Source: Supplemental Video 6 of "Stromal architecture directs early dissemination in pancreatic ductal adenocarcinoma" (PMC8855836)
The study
The authors image collagen and carcinoma cells in mouse and human pancreatic tissue, and build microtissues in vitro to study how carcinoma cells behave where an epithelium meets collagen. To make a microtissue, a Matrigel droplet from a microfluidic device is coated with primary tumour cells, cultured for several days in an agarose microwell, then embedded in a collagen matrix.

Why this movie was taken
It is part of the basic description of the microtissues, filmed at day 0 in collagen; no inhibitor is mentioned. The cells come from a KPCT mouse tumour (mutant Kras and p53, Pdx-1-Cre, tdTomato reporter). Red is tdTomato in carcinoma cells; cyan is fibrillar collagen, seen without label by second harmonic generation. The dark centre enclosed by the cells is the Matrigel droplet. Single panel, combined multiphoton and second harmonic imaging, one frame every 20 min for 12 h (37 frames). No clock or scale bar is visible in the frames supplied.

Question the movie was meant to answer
What do the carcinoma cell layer and the surrounding collagen do, if anything, during these 12 h at day 0?

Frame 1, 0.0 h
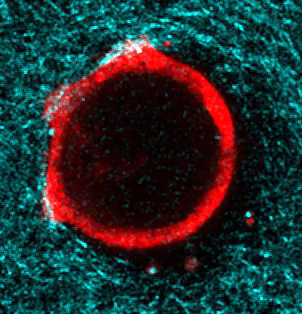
The pancreatic carcinoma cells form a closed, thin epithelial layer around a Matrigel droplet, modelling a tumour duct newly placed in collagen stroma. Their basement-membrane-like support lies inside, so the surface now meeting fibrillar collagen is probably one that had no matrix against it before embedding. Carcinoma cells generally grip collagen through integrins and pull on it with actomyosin, which can bundle fibres and strain the layer itself. The movie asks whether contact leads to traction, invasion, reshaping of the layer or nothing visible.

At this point the tdTomato-positive layer is unbroken and encloses a core with almost no second harmonic signal, as expected for Matrigel, which lacks fibrillar collagen. Contact with the collagen looks uneven. On one flank the layer rises into about three blunt corners, each overlapped by intense collagen signal, so the cells there have probably already attached and gathered fibres. The opposite side stays smooth and faces a zone poor in signal, suggesting little attachment, although fibres pointing out of the plane would also look dim. Some fibres beyond the layer curve around it, which could reflect gelation around the sphere or early pulling; one frame cannot separate these. The few small tdTomato-positive bodies outside are probably shed cells or fragments rather than invaders.

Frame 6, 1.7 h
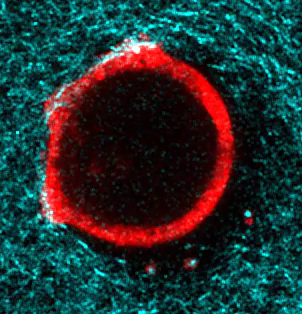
The carcinoma cells remain a closed layer, and the clearest activity is where they already touch collagen. On the attached flank, the collagen at the most prominent corner goes from a patch to a more continuous band along the cell surface. The corner itself broadens, and the shallow dip between it and its neighbour partly fills out. This develops gradually and is clearest by the end of the interval. Cells are probably spreading along fibres and drawing them in with actomyosin, enlarging the contact from existing attachments, though a slight shift in optical plane could also make the collagen look sharper.

The opposite side stays smooth and next to collagen-poor space, with no protrusions, so activity still follows contact. The outer tdTomato-positive bodies barely move, which supports shed cells or fragments over invaders. Their stability also means the nearby matrix is not yet being visibly hauled inward. No cell has left the layer, and any overall shrinkage is too small to separate from drift.

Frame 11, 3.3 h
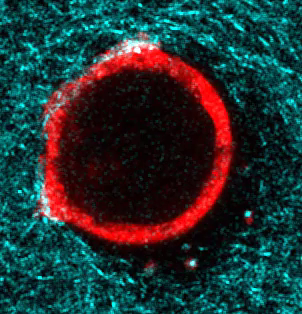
The carcinoma cells at the lower attached corner are probably now pulling on the collagen. From about 2.3 h, short fibre segments beyond this corner line up into thin strands that run outward from its tip. A longer line, running nearly tangentially beneath the layer, also points at the corner, but its segments already lay in a row at 0 h and are no more intense now. Actomyosin tension passed through integrins typically aligns fibres toward an attachment, so only the outward strands are new evidence for it, and fibres tilting into the optical plane would look similar. The cells here also show small, ragged tdTomato-positive tips pointing along the collagen, probably short protrusions probing it, with no cell leaving the layer.

The middle corner broadens and becomes rounder, consistent with continued spreading. The smooth side of the layer retreats very slightly from its collagen-poor surroundings while the outer bodies hold position. The whole microtissue may therefore be edging toward its anchored flank, but the shift is barely above measurement error. Traction, if real, remains local, and the epithelium stays closed.

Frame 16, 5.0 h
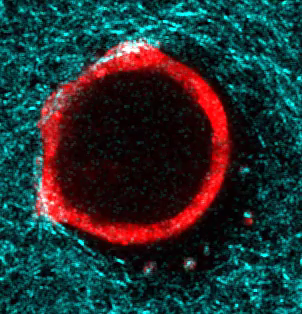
The carcinoma cells are consolidating their hold on collagen along the attached flank, and the middle corner changes most. There the layer pushes outward and thickens, leaving a shallow inward curve between it and the lower corner, while collagen streaks now lie among the tdTomato signal. The uppermost corner also fills out along one shoulder beneath its collagen band. The cells are probably spreading over and between bound fibres, though collagen just above or below the plane would also appear intermixed.

The smooth side retreats a little further and the inner cavity moves with it, while the outer bodies scarcely move. This strengthens the idea that the whole microtissue is edging toward its anchored flank, as expected if one-sided adhesion and traction are unbalanced.

Strands still converge on the lower corner, but they fade and return between frames, so the alignment noted earlier has not clearly progressed. The ragged tips there also shorten, suggesting transient probing. The epithelium remains closed, with no invasion visible.

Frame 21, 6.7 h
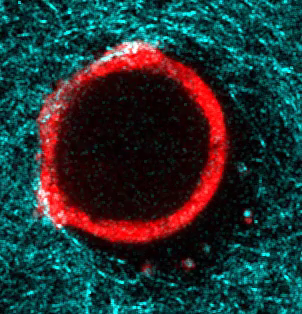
The carcinoma cells seem to be extending their collagen contacts along the attached flank. Between the middle and lower corners, the shallow inward curve becomes about a quarter shallower without disappearing, more likely because cells spread into the gap than because the corners let go. A small tdTomato-positive body standing against this edge was already visible at 3.7 h, so it is probably a retained fragment or a long-lived bump rather than a new protrusion. At the lower corner, collagen becomes a more continuous band hugging the cell surface from about 5.7 h, consistent with fibres being gathered against it by actomyosin pulling. However, fibre patterns far from the cells also change over the same interval, so a small focal shift could contribute.

The smooth side withdraws slightly again, and the cavity edge moves further inward than the outer surface, so the core's cross-section falls by about 3% as the wall thickens a little. The outer bodies barely move, and the collagen-poor gap therefore widens marginally, suggesting that this side is weakly attached and follows the anchored flank. The layer remains closed, and no cells are seen invading.

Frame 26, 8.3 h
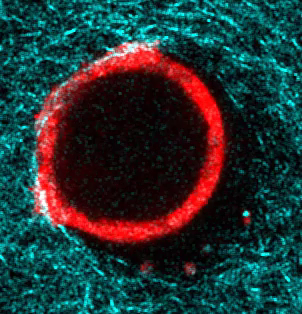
The carcinoma cells at the lower corner now meet a straight collagen strand, but not one held steadily. The tangential strand running from this corner beneath the layer stands out sharply at 7.3 and 7.7 h, reaching the cell surface as a continuous line, then weakens at 8.0 and again at 8.3 h without shortening. Traction through integrins and actomyosin could straighten a fibre in this way, but one passing briefly through the optical plane would do the same, and neither tension nor its duration can be read here. Short tdTomato-positive tips keep appearing beside the collagen band, including one pointing outward at 8.3 h, so the cells are probably still probing the matrix without leaving the layer.

Between the lower and middle corners, a thin collagen line comes to lie against the cells by 8.0–8.3 h, although the hollow between the two corners does not shrink further. The contacts are therefore probably still separate. The middle corner is blending into its shoulder toward the uppermost corner.

The smooth side remains bare of protrusions and retreats only marginally, so attachment is still one-sided and the epithelium stays closed.

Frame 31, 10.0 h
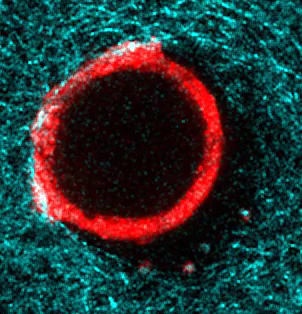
The carcinoma cells keep their one-sided grip on the collagen while the layer thickens and the matrix around it begins to deform. Collagen beneath the layer shifts toward it by about 1% of the layer's width, whereas collagen above barely moves, so this is not simple drift of the whole field. The cells may be drawing the matrix in, although the gel could also be settling. The smooth side retreats about twice as far as the adjacent collagen, and the core's cross-section falls by a further 3%, so the retreat is partly the epithelium's own movement.

At the lower corner, a blunt tdTomato-positive protrusion crosses outside the collagen band at 9.0 h and has largely withdrawn by 9.3 h, while the band persists. This is probably actin-driven probing that failed to stabilise, since no cell follows it. The tangential strand fades over the same frames and partly returns by 10.0 h.

A low bump also rises from 9.0–9.3 h on the underside facing the collagen-poor gap, and is clearest at 10.0 h. Cells can therefore protrude or bulge without visible fibrillar collagen beside them. The middle corner stands out again by 10.0 h with collagen against its shoulder, and the uppermost corner sharpens from 9.7 h into a squared tip. The layer remains closed.

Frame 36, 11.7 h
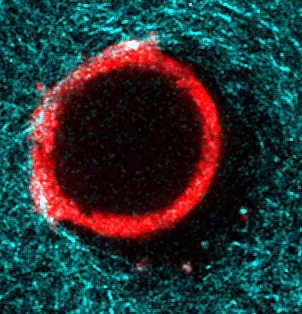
The carcinoma cells are now extending small protrusions at all three attached corners, still without invading. At the lower corner, a tdTomato-positive point lengthens from 11.0 h along the tangential collagen strand. The part of the strand just ahead of it becomes a short, intense segment from about 10.7 h and stays visible. A cell edge is probably following this fibre and pulling on it, though refocusing could also brighten the strand. A separate collagen strand meets the middle corner from outside at 10.3 h and again at 11.7 h, but is weaker between.

On the shoulder above the middle corner, a bump appears at 10.7 h and becomes a rounded knob beyond the collagen band by 11.3–11.7 h. At the uppermost corner, a thin point at 10.7–11.0 h has retracted by 11.3 h, while a small bead stays at the surface and sits just beyond it by 11.7 h. These could be actin-driven protrusions, blebs or shed fragments, and the knob could be a cell beginning to emerge, but its origin and fate remain unresolved.

The low bump on the underside, facing the collagen-poor gap, subsides over the interval. The smooth side retreats more than the surrounding gel, which now shifts almost uniformly, so drift explains only part of the movement. The layer remains closed, with the longest protrusions at collagen contacts.

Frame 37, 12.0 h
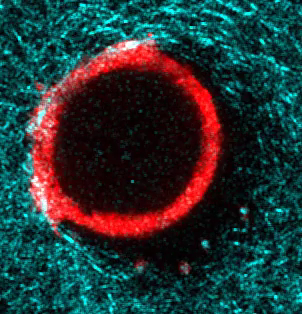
The carcinoma cells end the 12 h still as a closed layer, with their longest protrusions on the flank that grips collagen. At the lower corner the tdTomato-positive point becomes slightly longer and sharper, and almost meets the intense segment of the tangential strand. Beyond that segment, the strand now reads as a nearly continuous straight line. A cell edge is probably extending along this fibre and perhaps tensing it through integrins and actomyosin, but the strand has faded and returned before, so one interval cannot establish sustained pulling.

The knob above the middle corner dims slightly but keeps its area and place. One frame cannot tell a bleb or fragment from a cell beginning to emerge.

The underside bump has nearly flattened, and the collagen-poor side is smooth again. Compared with 0 h, the layer lies about 8% of its width nearer the attached flank, its outline is about 5% smaller in area and the core's cross-section about 13% smaller, so the wall has thickened. This is a modest reshaping of a stable epithelium, with local adhesion and probing at day 0. Contractile traction is a likely cause but was not measured, and neither clear invasion nor large-scale collagen realignment is seen.

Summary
The carcinoma cells form a closed epithelium around a Matrigel core and engage fibrillar collagen mainly along one flank. There, three corners already carry collagen at 0 h, so attachment probably began before filming. Cells generally grip collagen through integrins and pull it with actomyosin. Consistent with this, outward strands converge on the lower corner from about 2.3 h, and small protrusions probe the matrix, one crossing the collagen band at 9.0 h and withdrawing by 9.3 h. A point follows a strand there from 11.0 to 12.0 h. That strand peaks at 7.3–7.7 h, fades by 9.3 h and returns, so sustained pulling is unproven.

Over 12 h the layer shifts toward its attached flank by about 8% of its width, or roughly 6% after subtracting the movement of the surrounding gel. Its outline shrinks by about 5% in area, the core's cross-section by about 13%, and the wall thickens. No cell is seen invading.

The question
Partly answered. The carcinoma layer stays closed (all frames), shifts toward its collagen-bound flank and remodels its contacts there (0, 3.3, 6.7, 10.0, 12.0 h). Small protrusions form and some withdraw (9.0–9.3, 10.7–12.0 h), but none becomes clear invasion; a day 3 microtissue from the same study, by contrast, shows cell strands extending beyond the layer. Collagen changes mostly locally: bands hug the attached cells, and a strand meets the lower corner (7.3–8.3, 12.0 h). Farther out, collagen beneath the layer moves toward it by about 2% of the layer's width more than collagen above, mostly at 8.3–10.0 h. Large-scale realignment is not established, because curved fibres are present from 0 h and distant patterns vary with focus. Traction is inferred, since force was not measured. One microtissue in one optical plane cannot show whether this is typical or what the rest of the surface does.

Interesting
1. The epithelium thickens as its core narrows, slowly until 5 h and mostly afterwards, chiefly between the middle and lower corners and beneath the layer. Cells could be growing taller, piling up or compressing the Matrigel. Moderate confidence in the change, low in the cause: weak tdTomato patches seen through the core fade by 6.7 h and outer bodies come and go, so the section may have moved, and an FAK-inhibited microtissue from the same study also loses about 7% of its imaged area. Test with z-stacks, membrane labels and blebbistatin.

2. The microtissue moves toward its attached flank while the collagen-poor gap behind it widens and the surrounding gel lags. Unbalanced adhesion could tow the epithelium. In fibrosarcoma spheroids, contractility draws nearby collagen inward within 7 h of embedding (PMC4791242), far more strongly than here. Moderate confidence in the shift, low in traction as its cause, since gel settling could contribute. Test with beads in the collagen, integrin β1 blockade and cell-free Matrigel droplets.

3. The longest protrusions appear where collagen touches the cells, and the last extends along a strand. The collagen-poor side is not inert, though: a low bump rises there at 9.0–10.0 h and subsides by 12.0 h. Contact could stabilise probing that occurs anywhere, or already protrusive cells could gather collagen. Fairly confident in the bias, unsure of direction. Test with an actin reporter, presenting collagen to one side and sparing the other.

